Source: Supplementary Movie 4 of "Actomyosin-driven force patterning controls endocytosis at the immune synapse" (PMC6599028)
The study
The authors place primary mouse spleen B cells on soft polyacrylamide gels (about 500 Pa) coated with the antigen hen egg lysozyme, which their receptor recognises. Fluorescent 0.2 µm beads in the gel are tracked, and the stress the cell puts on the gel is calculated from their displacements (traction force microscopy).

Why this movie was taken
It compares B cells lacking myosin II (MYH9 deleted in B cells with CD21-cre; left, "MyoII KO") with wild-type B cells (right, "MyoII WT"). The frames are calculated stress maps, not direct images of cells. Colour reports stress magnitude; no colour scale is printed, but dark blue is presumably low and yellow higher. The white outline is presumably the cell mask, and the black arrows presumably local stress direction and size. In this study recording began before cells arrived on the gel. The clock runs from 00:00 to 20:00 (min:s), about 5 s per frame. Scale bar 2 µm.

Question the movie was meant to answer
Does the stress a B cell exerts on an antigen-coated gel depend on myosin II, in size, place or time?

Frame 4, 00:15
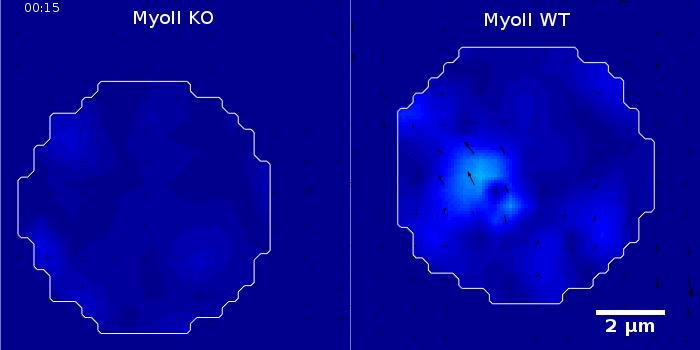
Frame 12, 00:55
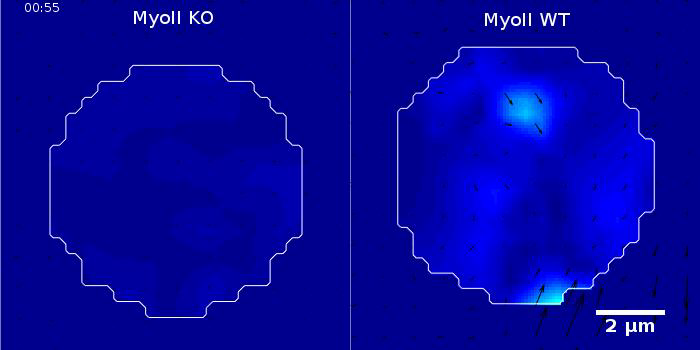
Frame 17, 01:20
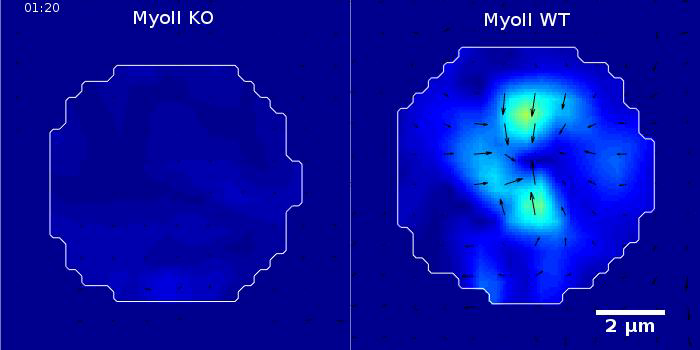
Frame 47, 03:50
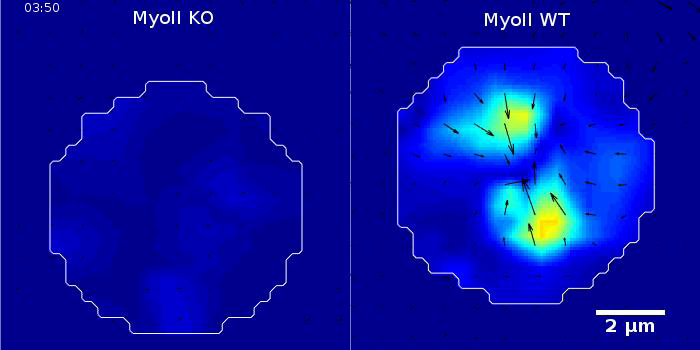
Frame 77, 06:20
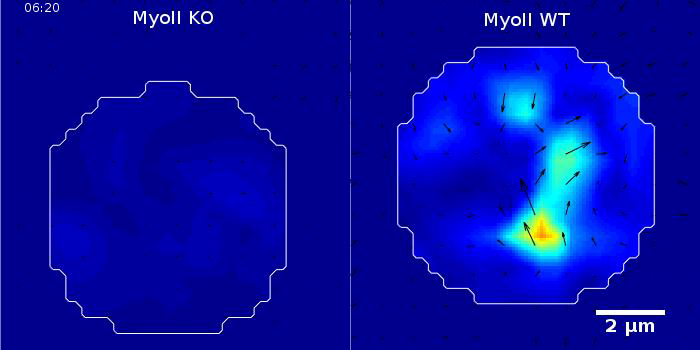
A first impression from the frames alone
The first pulling site is reused for 20 min, but its pull changes direction. Seen: the interior site loaded at 00:15 lies within about half a micron of the interior peaks at 01:20, 04:00, 06:15, 06:35, 08:00, 09:05, 09:55, 13:05, 18:15 and 20:00. The notes treat these mostly as separate events. The place is fixed but the pull is not. It points toward the near edge at 00:15, across the synapse at 01:20, 04:00 and 18:15, along the main axis toward the lasting anchor at 08:00-09:55, and obliquely at 13:05 and 20:00. Inference: this could be a lasting antigen-receptor anchor that different parts of the actomyosin network take hold of in turn, so the network reorients around fixed anchors. A bead always mismatched to the same neighbour should give one preferred direction, so the changing direction weakens simple mistracking. A sparse bead position could still fix where the peak appears.

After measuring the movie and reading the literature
Recurring flank pull: inward flicker plus likely tracking jumps
One spot on the side of this one B cell's contact does light up repeatedly on the stress map, but its changing pull is mostly a scattered, slowly drifting inward pull mixed with six brief same-direction jumps that resemble a flicker seen outside the cell and are probably bead-tracking errors.

What cannot be tested comes first: the beads and tracks under this cell are not available, nor is its actin, antigen or receptor imaged. The cause of the signal is therefore inferred, from one wild-type cell.

The recurrence is real in the map. All 11 frames named by the first reader have a peak near the same flank position, and 74 of 241 frames do overall. Because stress is computed on a 0.432 µm grid, "same place" means about one grid node. The site goes silent for about a minute at a time. The opening event is about 20 Pa, beside an opposite patch, and 63% of frames of the BSA control cell have a peak as bright. It is a poor founding anchor. The BSA cell also has recurring sites.

The direction varies, but 96% of 73 peak frames pull inward. If the network turned around a held anchor, successive angles should resemble each other. At 5-20 s they do not significantly (p=0.07-0.30). Against my reading, lags of 40 s and 80 s do correlate (p=0.004 and 0.046), and block averages drift more than shuffling gives (p=0.004), from 53 to 7 degrees but not steadily. A slow turn of the inward pull therefore survives, with no cause shown.

The most striking excursion, the upward pull at 08:00-10:40, behaves differently. The site shows 8 isolated jumps among 22 bright runs; the two main sites show 0 of 30 and 0 of 33. Six of the 8 share one direction, 94-115 degrees; two earlier ones point at 40-42. The first reader argued that a mismatched bead should give one preferred direction. Once separated from the ordinary inward pull, these six do. A node outside the cell gives the same behaviour: 26 long arrows, 20 of them single-frame, almost one direction (R=0.98), although another outside node does not keep one direction. Bead spacing in another cell and the permitted linking distance make mismatches possible.

A brief actin protrusion is the main biological rival. The paper reports central, localised, disorganised bead motion tied to actin patches and warns that its algorithm cannot treat localised forces. Figs. 1-5, 7 and 8 do not plot one reused site, and my searches found no direct report.

Verdict: the reused, turning anchor is not supported. Its strongest part is probably a tracking artefact; the rest is a flickering inward pull with a slow drift.

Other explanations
(a) Brief central actin protrusions dragging a bead (paper's non-coordinated forces). For: inner-synapse site; patches and local bead motion rise together (Fig. 5e,f). Against: near-identical repeated vectors switching in 5 s; patch track durations in Fig. 7d sit mostly above 10 s. Actin not imaged here. About 17%.

(b) Lasting antigen-receptor anchor on which the network reorients. For: 11 of 11 named frames recur; slow block drift p=0.004; lag-8 and lag-16 correlation. Against: silent gaps of about 1 min, no significant angle memory at 5-20 s, jumps, quantised position. Antigen and receptor not imaged. About 10%.

(c) Pure noise throughout. For: recurrent spots in BSA. Against: 96% inward, drift above shuffling. About 5%.

(d) Display fault: minimum frame difference 4.4, so no repeated frames; site values below the ceiling. Unlikely.

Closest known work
Nearest: PMC6599028 (opened, source): central localised disorganised bead displacements tied to actin patches in these cells; what differs is following one site over 20 min. PMC6917489 (opened, passages): actin foci and fibres in B-cell synapses pull on antigen membrane; no reused site with a turning traction vector in the passages read. PMC5325618 (opened, passages): marker spacing and peak errors in traction maps. PMC9142150 (not opened, search summary only): inward-flowing actomyosin arcs in B cells. Left as new: only the weak slow drift of the inward pull at one site in one cell, cause unknown.

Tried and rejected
Three earlier arrow readings (a check no output; a check missing values; a check lost many arrows) were discarded, including the direction figures in a check. The moving-centre prediction failed and force balance only partly worked. My first draft said angle memory was absent and drift weak; a check shows drift and lags 8 and 16 above shuffling, so the claim is narrowed to short lags. It also treated all jumps as one direction; two of eight differ. Shuffling treats frames as independent, several lags were tested, and arrows are drawn at every second grid node.

